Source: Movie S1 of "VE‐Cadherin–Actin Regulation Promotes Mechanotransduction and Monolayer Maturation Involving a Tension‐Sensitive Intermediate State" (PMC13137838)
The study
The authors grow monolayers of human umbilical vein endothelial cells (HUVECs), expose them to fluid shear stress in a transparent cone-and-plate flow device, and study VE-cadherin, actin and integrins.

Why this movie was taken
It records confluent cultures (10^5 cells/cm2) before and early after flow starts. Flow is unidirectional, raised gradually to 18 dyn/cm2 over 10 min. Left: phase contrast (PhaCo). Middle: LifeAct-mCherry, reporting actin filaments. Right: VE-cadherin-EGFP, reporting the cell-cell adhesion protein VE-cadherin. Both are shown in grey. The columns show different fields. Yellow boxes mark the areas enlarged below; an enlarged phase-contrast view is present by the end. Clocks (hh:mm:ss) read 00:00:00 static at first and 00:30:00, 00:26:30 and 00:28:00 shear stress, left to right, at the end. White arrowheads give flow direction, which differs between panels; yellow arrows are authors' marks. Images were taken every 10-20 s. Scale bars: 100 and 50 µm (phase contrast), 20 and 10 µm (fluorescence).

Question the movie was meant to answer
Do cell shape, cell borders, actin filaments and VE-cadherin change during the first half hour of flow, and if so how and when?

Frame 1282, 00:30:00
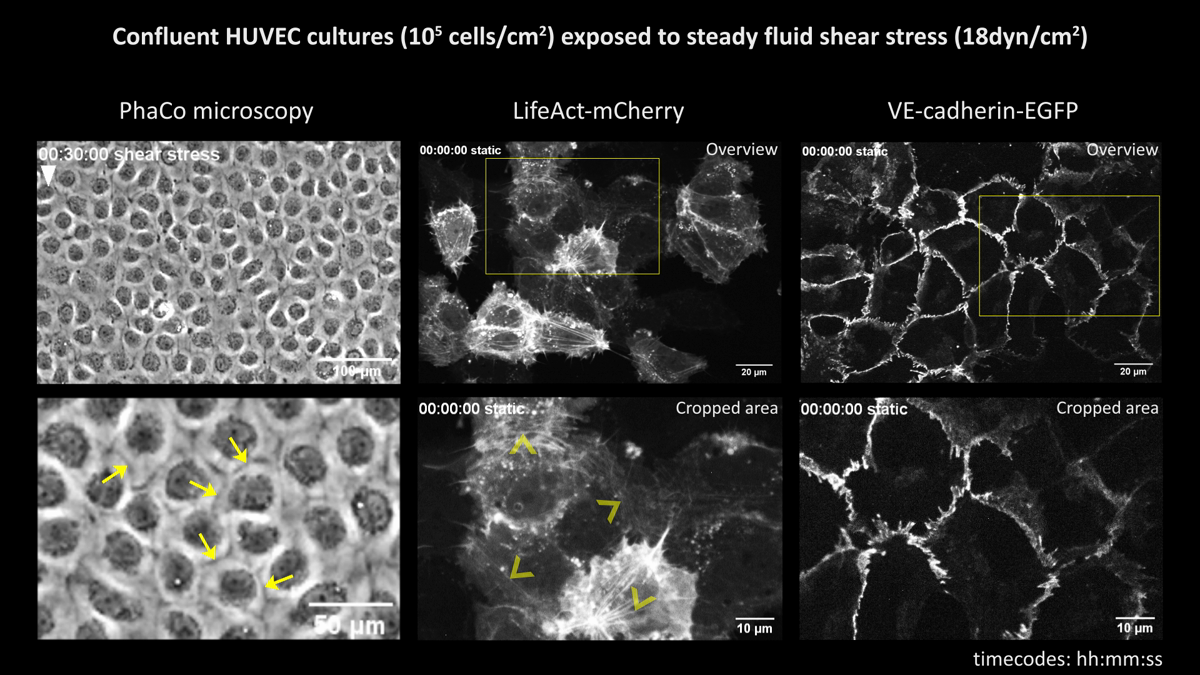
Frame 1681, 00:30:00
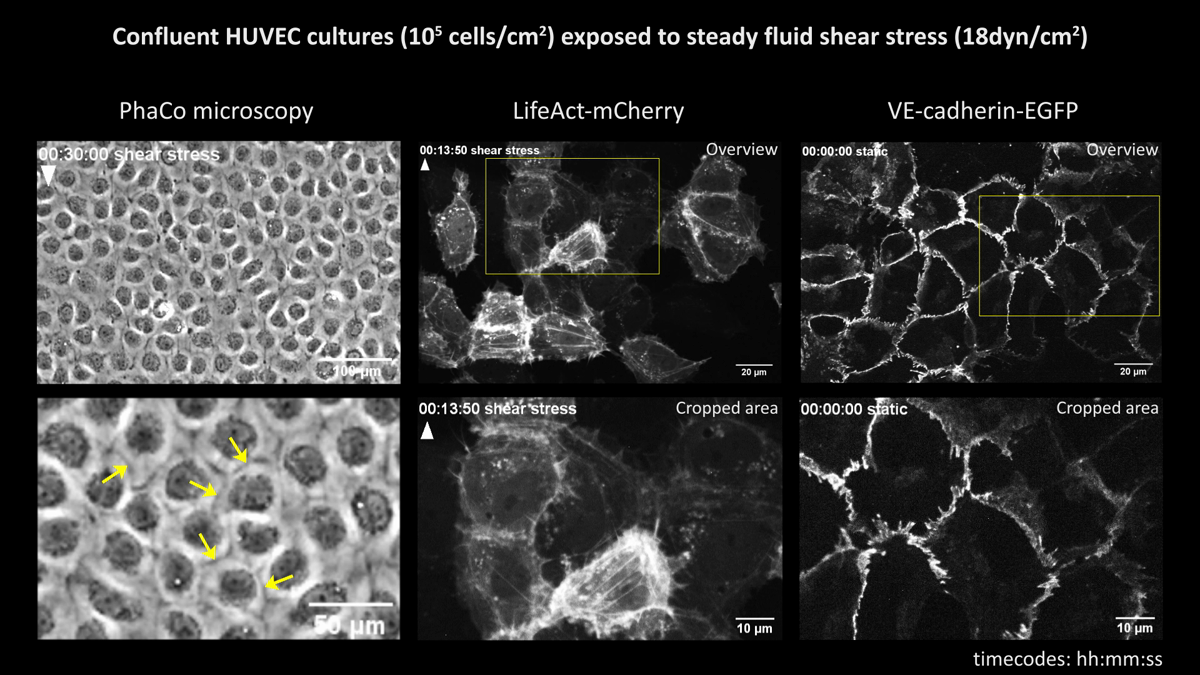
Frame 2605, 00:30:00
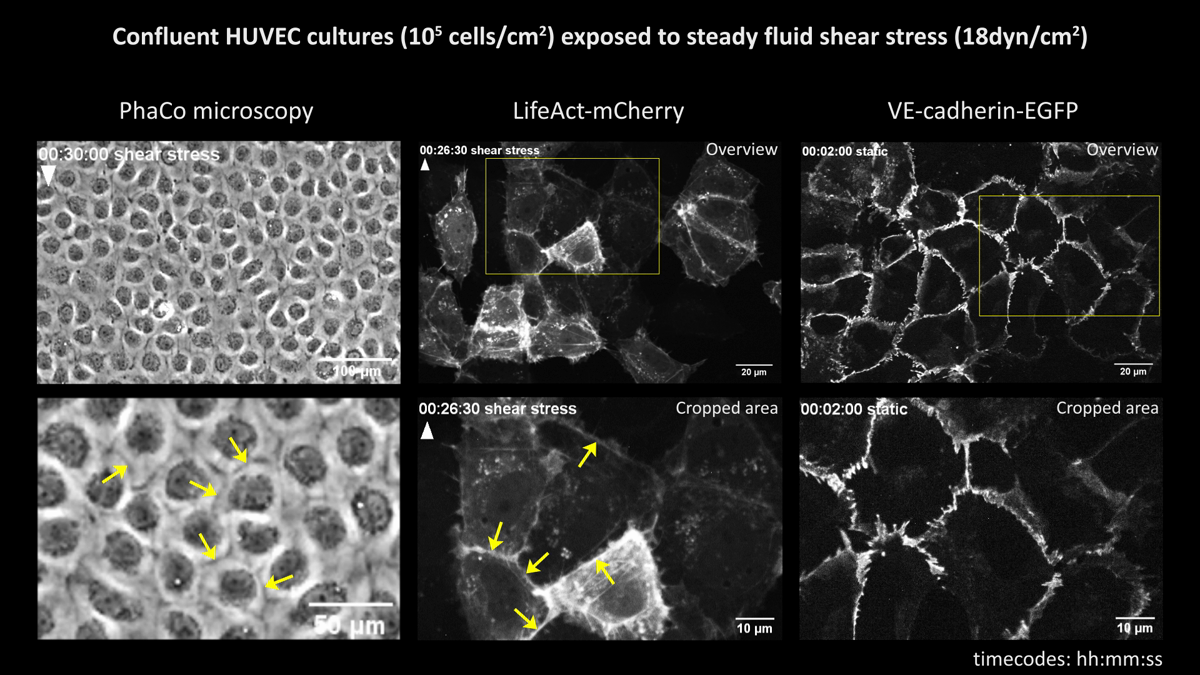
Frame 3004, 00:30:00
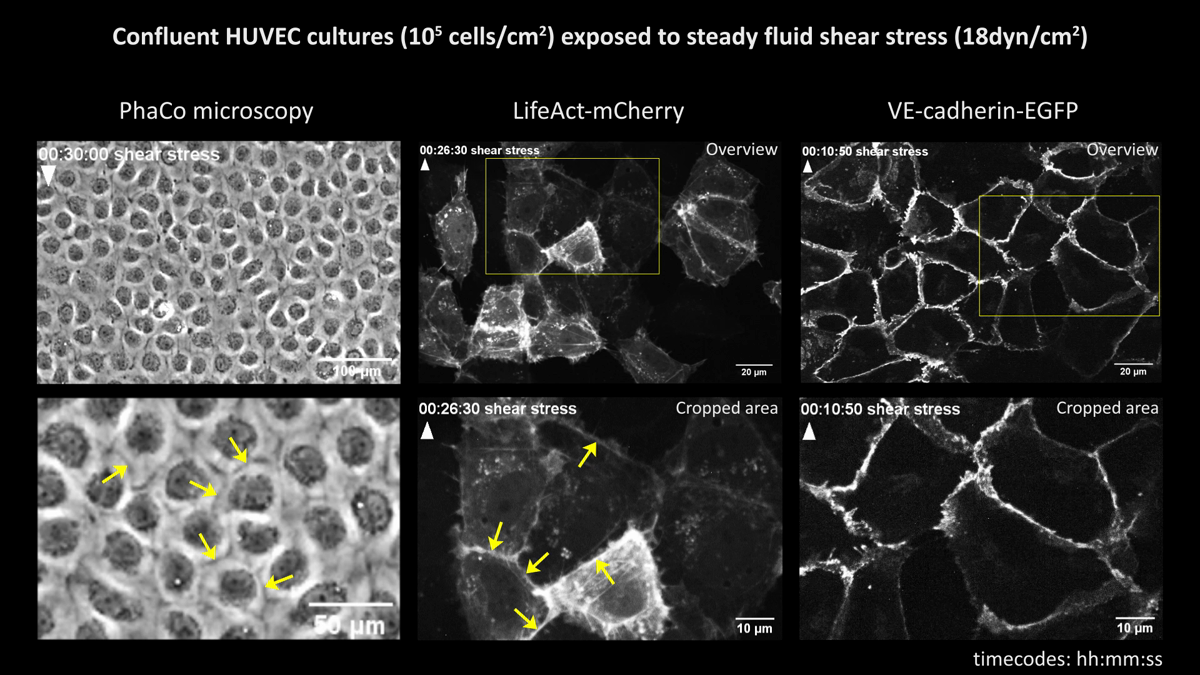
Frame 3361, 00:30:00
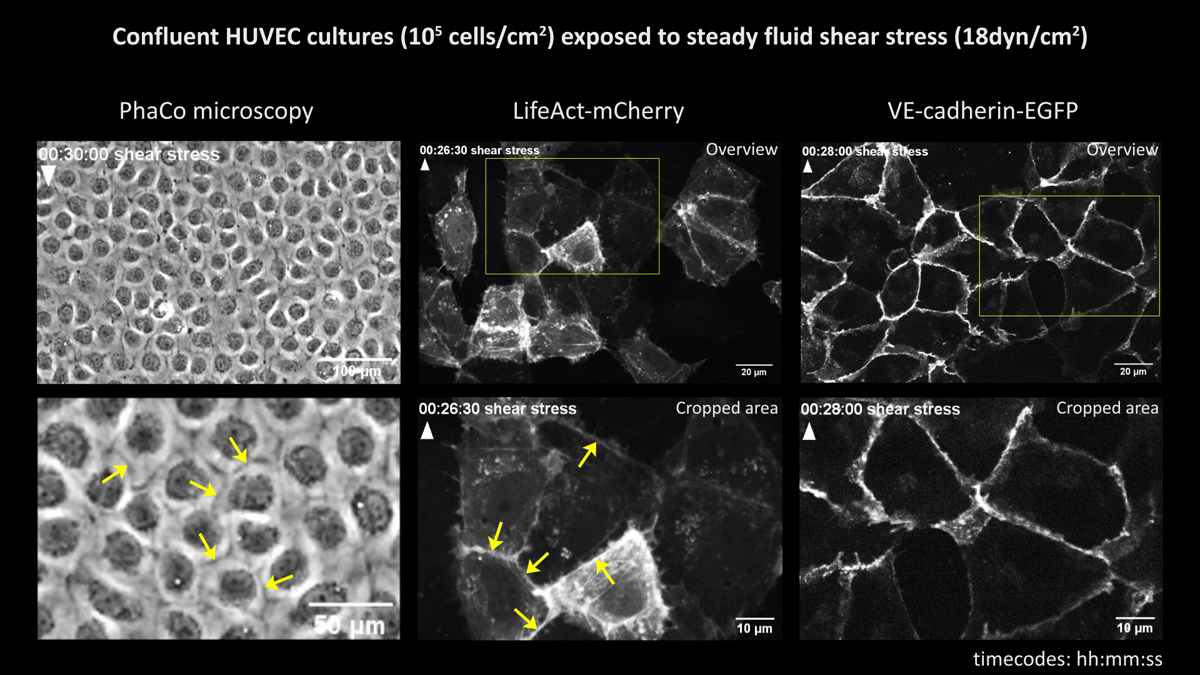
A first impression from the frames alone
VE-cadherin fills speckled plaques at multicellular corners while neighbouring borders become smooth lines. Seen: from about 15:40 of shear the central corner begins to fill. It is a speckled triangular plaque by about 20 min and still present at 28:00, and a second plaque appears at the left corner, while two-cell borders nearby stay long and smooth. The notes found little change in total VE-cadherin signal, which favours rearrangement of existing protein. Established: small actin-driven lamellipodia can form VE-cadherin plaques where endothelial cells overlap. Inference: flow may confine protrusion to corners instead of stopping it, or tension carried along straightened borders may gather VE-cadherin at the vertices. The background does not predict different behaviour at corners and edges.

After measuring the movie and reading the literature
A shrinking cell border bunches into corner plaque
In one field of endothelial cells under flow, the clearest broad patch of the adhesion protein VE-cadherin at a corner formed as one existing cell border shortened by about half while keeping about the same area of VE-cadherin; most other corners already had broad patches before flow.

What cannot be tested comes first. The movie has about 8 min without flow, no static culture of equal length, one VE-cadherin field and no actin in the same cells. Whether flow causes the corner patches, and whether cells actively protrude there, is untested.

The patches are real. VE-cadherin regions at least about 5 um wide rise from 11-54 um2 before flow to 219-247 um2 at 16-22 min in the enlargement, and from 11-17 to 93-99 um2 at the central corner. The general claim that corners differ from edges is weaker. Corners with a patch at least 4.7 um wide number 20 of 30 and 21 of 36 before flow, 30 of 37 at 18 min and 23 of 36 at 28 min. The share of wide patch lying near corners rises from about 0.57 to 0.73 and falls to 0.64, partly because more of all border lies near corners.

How the central plaque forms is clearer, for 1 of 1 border measured. Widening begins at one end of a two-cell border by about 4 min and at the other by 10:30, earlier than the first reader wrote. The border then shortens from 21-23 um to 10-11.6 um and the patches merge. With the ends removed and end points jittered, its VE-cadherin area shows no trend (75-87, later 66-101 um2) while its mean width goes from about 3.7 to about 7 um. The signal is not perfectly constant: 83 k before flow, 144 k at 10:30, 93-102 k late. The neighbouring smooth border keeps its length and 2.0-2.7 um width. The plaque is therefore best read as bunching of an existing contact, with some active protrusion possible. The left-corner plaque was too ragged to measure.

Pulling by tension is unlikely, because the authors measured lower myosin phosphorylation and slower recoil at 20 min. In Movie S2, the same field, the plaque compacts at about 40 min (interpolated), and new corner patches appear that the authors outline in red. Compaction is how plaques from overlapping lamellipodia are already described to end.

The paper calls plaques JAIL and flow-exposed junctions homogeneous. Its Figure 4c2 shows an outlined JAIL at the end of a linear border, and the Figure 8 scheme draws some near corners, without comment in the passages read. The nearest opened paper, PMC5738342, has large plaques at cell poles and small ones at lateral borders. What is left as new is one shrinking border with retained VE-cadherin area: a modest new case of a known process.

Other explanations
1. Residual JAIL, i.e. active lamellipodia at corners (about 23 %). For: authors outline similar patches as JAIL in Fig 4c2 at a border end and in S2 at about 1:10; signal on the measured border rose up to 10:30; corner share of wide plaque rose 0.57 to 0.73. Against: area on that border shows no trend; the rise in number of wide corners is small and, at 4.7 um, reverses by 28 min. Needs actin in the same cells; cannot be run here.
2. Chance cell rearrangement unrelated to flow (about 7 %). For: wide corners before flow, dim cell next to the plaque, no time-matched static control. This concerns the trigger and could also be true together with border shortening.
3. Tension along straight borders pulls VE-cadherin to vertices (about 5 %). Against: lower MLC phosphorylation and slower recoil after laser cuts at 20 min; signal on the neighbouring smooth border 2.5-3.3 k/um, only slightly lower late.
4. Tilted or out-of-focus border (about 5 %). Against: adjacent borders stay thin and the patch is speckled. Sharpness fell modestly and there is no z-stack, so not excluded.

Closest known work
PMC5738342 (opened passages) is the nearest: VE-cadherin plaques from ARP2/3-driven JAIL that cluster and rejoin the junction; large JAIL at cell poles, small at linear lateral borders. Same plaque and same idea of location; different setting (migration, VEGF), not early flow or multicellular corners. Left as new: one border in one field shortening by half with no trend in VE-cadherin area, ending as a corner plaque.
PMC13137838 (source, opened passages): same cells, plaques called JAIL; no corner/edge separation in what was read.
PMC7815704 (opened passages): JAIL review, same pole/lateral asymmetry.
PMC12454053 (opened passages): TNF intermediate state, linear VE-cadherin and smaller plaques within 30 min.
PMC6119192 (abstract only): junction-based lamellipodia move endothelial junctions in vivo.
PMC8380458 (abstract only): rasip1 loss destabilises tricellular junctions.

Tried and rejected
A check widths included caption text below the panel; replaced by a check. A fixed box gave a rise in central signal (about 130 to 228 k), but the border moved into the box; replaced by a corridor that follows the border. That corridor included pieces of other borders at its ends; repeated without them and with jittered end points, which kept the area result but showed a transient rise in signal. Mean border width near corners hardly changed (2.9 to 3.1 um). The count of wide corners is weak support. The left-corner border was too ragged to measure. Saturation and repeated frames rejected as causes; a focus change is not fully excluded. Seven literature searches returned no open paper on corner plaques at flow onset.

